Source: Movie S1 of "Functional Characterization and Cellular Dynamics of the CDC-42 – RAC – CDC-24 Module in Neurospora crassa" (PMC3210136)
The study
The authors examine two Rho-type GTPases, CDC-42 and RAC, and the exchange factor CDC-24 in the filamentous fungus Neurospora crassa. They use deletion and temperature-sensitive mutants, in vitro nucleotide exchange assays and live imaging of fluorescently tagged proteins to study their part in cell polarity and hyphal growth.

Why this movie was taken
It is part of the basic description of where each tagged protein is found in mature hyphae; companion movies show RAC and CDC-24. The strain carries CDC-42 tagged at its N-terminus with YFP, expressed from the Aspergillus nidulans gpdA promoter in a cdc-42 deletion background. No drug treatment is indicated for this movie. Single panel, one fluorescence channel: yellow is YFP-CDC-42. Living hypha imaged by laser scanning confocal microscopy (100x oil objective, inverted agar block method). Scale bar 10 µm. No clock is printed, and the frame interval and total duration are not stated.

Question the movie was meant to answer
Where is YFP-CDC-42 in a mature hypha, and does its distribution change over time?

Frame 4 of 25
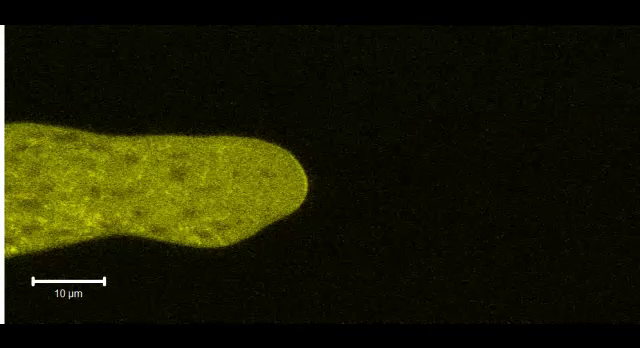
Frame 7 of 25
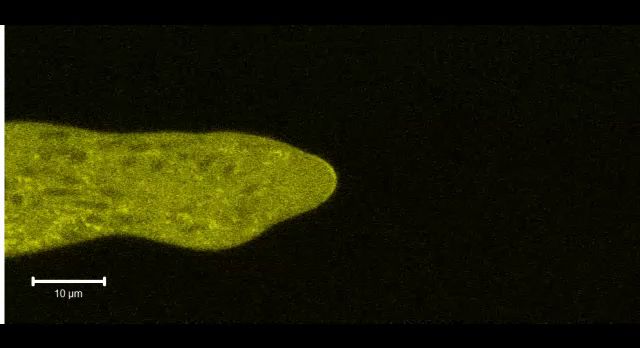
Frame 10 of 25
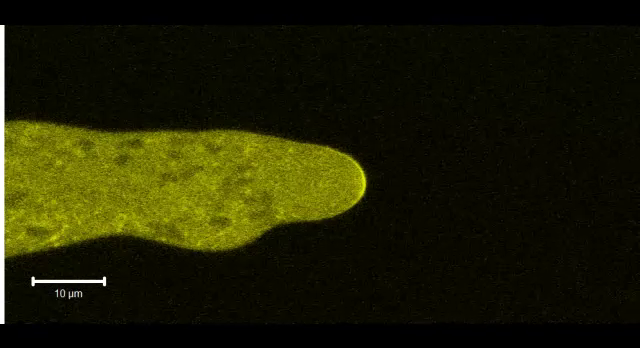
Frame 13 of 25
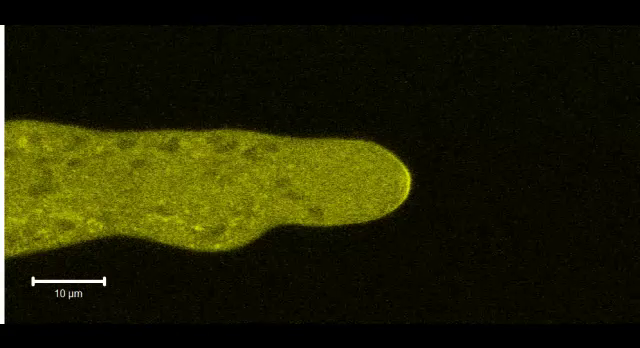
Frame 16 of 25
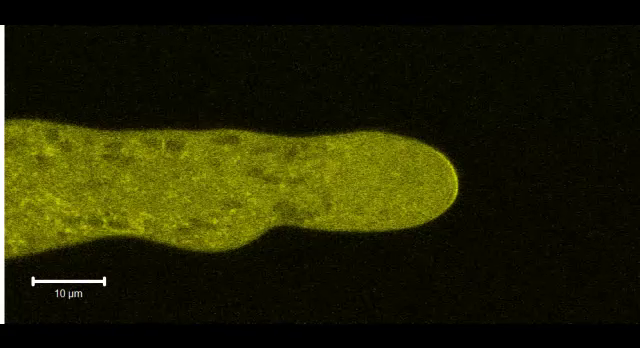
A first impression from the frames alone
A strong CDC-42 cap appears as the hypha changes from reshaping to sustained, centred elongation. Seen: the rim is faint and variable through frame 8, strengthens in frame 9, is a bright crescent by frame 10 and persists through frame 13. Cytoplasmic signal and edge sharpness change little. The tube is by then better centred and its steps become even. Established: Rho GTPases can cluster at a cortical site by positive feedback through their exchange factor. Inference: the cap may have crossed a recruitment threshold that fixes the growth axis. It could also be a result of recovered vesicle delivery, for example after mounting stress.

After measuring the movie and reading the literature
A growing fungal tip abruptly gains CDC-42
In one fungal thread, filmed once, the polarity protein CDC-42 rises abruptly at the membrane of the very tip after a narrower tube has already begun to push out, and stays high while the tip speeds up; the only other film of the same protein does not repeat this.

A hypha of Neurospora carries the Rho-type GTPase CDC-42 as a cap on the membrane of its tip. In Movie S1 the cap changes. For eight frames the apical rim is about 1.2 times the neighbouring cytoplasm; it is 1.4 in frame 9, 1.7 in frame 10, and then about 1.4-1.6 until the tip reaches the image border. The break falls after frame 8. The side membrane does not change, the cytoplasm dims only slightly and nothing in the cell is saturated. Tip edges are equally sharp before and after, and blurring a strong cap down to the early level makes edges much softer than those seen. The first reader's rise is therefore there, in one hypha. One optical plane cannot exclude a small off-centre section.

The proposed meaning does not fit the order of events. The hypha almost stalls in frames 4-5, then narrows and pushes out at 1.5-2.2 µm per frame in frames 6-8 with the cap still faint. The cap rises in frames 9-10, when steps are short. Elongation then becomes even and quickens to about 3 µm per frame, while the cap slowly declines. Frames of equal speed have a weak cap before and a strong one after. The axis was already steady and became neither steadier nor better centred. The cap therefore did not visibly choose the axis. A second narrowing in frames 19-22 brought no second step.

It does not repeat. In Movie S4, the only other movie of this marker, the leading tip extends 2.8-7.3 µm per frame with a cap of 1.0-1.2, and on its one renewed speed-up the cap fell. Poorer focus there weakens, but does not remove, this counter-evidence. What brings CDC-42 to the tip is untested: there is no z-stack, clock, vesicle marker or activity reporter. The paper's cytochalasin-treated tips with caps (Fig. 8) make actin-borne delivery a less likely cause.

The source paper shows the crescent as a still (Fig. 7A) and no time course of it; its Discussion proposes a switch to a small apical cap at a certain extension rate in branches and germlings. In Trichoderma, a reporter of active Cdc42/Rac1 leaves the tip on arrest and returns on resumption, reportedly as in Neurospora; Neurospora endocytic patches also rearrange beyond a critical speed. This is a new case of a known kind. The part left as new, a strong cap arriving after the tube has started, rests on one event and needs z-stacks of many restarting tips.

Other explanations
Optical section moving onto the apex, or a tip tilting into plane (about 25%): cannot be excluded from one plane, and Movie S4 caps are weak where edges are blurred. Against: tip edge width is unchanged and the blur test does not reproduce the early frames. Limits of that test: it models simple blur, not a small off-centre section that misses the pole of a narrow cap, and a bright rim itself affects the edge-width measure. 
Cap as a result of restored vesicle delivery (about 10%): fits a cap following the first growth pulse. Against: the pulse in frames 6-8 brought no cap, and Fig. 8B shows a YFP-CDC-42 cap at a distorted tip under cytochalasin A, Fig. 8A under benomyl. No vesicle marker, so untested here. 
Same amount gathered onto a narrower tip (under 5%): tip radius fell at frames 6-7 (3.7 to 2.9 µm) with no rise and was 3.6-4.5 µm in frames 11-17 with a high cap; summed rim excess rose from 0.4-1.5 to 3.2-4.3 in frames 10-16. 
Bleaching, saturation or display scaling (under 2%): checks speak against it.

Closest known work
Nearest, opened: PMC8148604. In Trichoderma atroviride a reporter of active Cdc42/Rac1 disappears from the apex on growth arrest and reappears 'as soon as tip polarity was re-established and hyphal growth resumed', stated to match the N. crassa strain. Same: loss and regain with growth. Different: active GTPase rather than total CDC-42, full arrest, another fungus, and no delay reported; crescent displacement preceded turning there. Left as new: only the delay of the strong cap behind an already extending tube, in 1 hypha.
PMC3210136 (source, opened): same marker; speed-linked switch to a small cap stated for branches and germlings, no account of a gain in a mature tip.
PMC12387980 (opened): N. crassa endocytic patches go from cap to collar beyond a critical elongation rate in germlings, branches and regrowing hyphae; different protein, causality not claimed.
PMC5133687 (opened): review; CDC-42 accumulates before symmetry breaking.
PMC3265482 (opened): returned passages had no CDC-42 timing.
PMC7464287, PMC7002011, PMC3240611 (listings only, not opened): fission yeast Cdc42 oscillation model, positive feedback, growth zones rebuilt in spheroplasts.

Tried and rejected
Better centring of the tube: not found. Cap as read-out of current speed: rejected by matched-speed frames. Simple defocus as sole cause: not reproduced by the blur test. Narrowing as cause: wrong timing, and a second narrowing brought no step. A cruder circular-window measure gave the same rise (0.94-1.00 in frames 1-8 to 1.09-1.17 in frames 10-15). Matching Fig. 7A to a Movie S1 frame by eye: no convincing match. Lag correlations: too short and trending. Movie S5 frame 4: tip clipped by the field edge, not used.

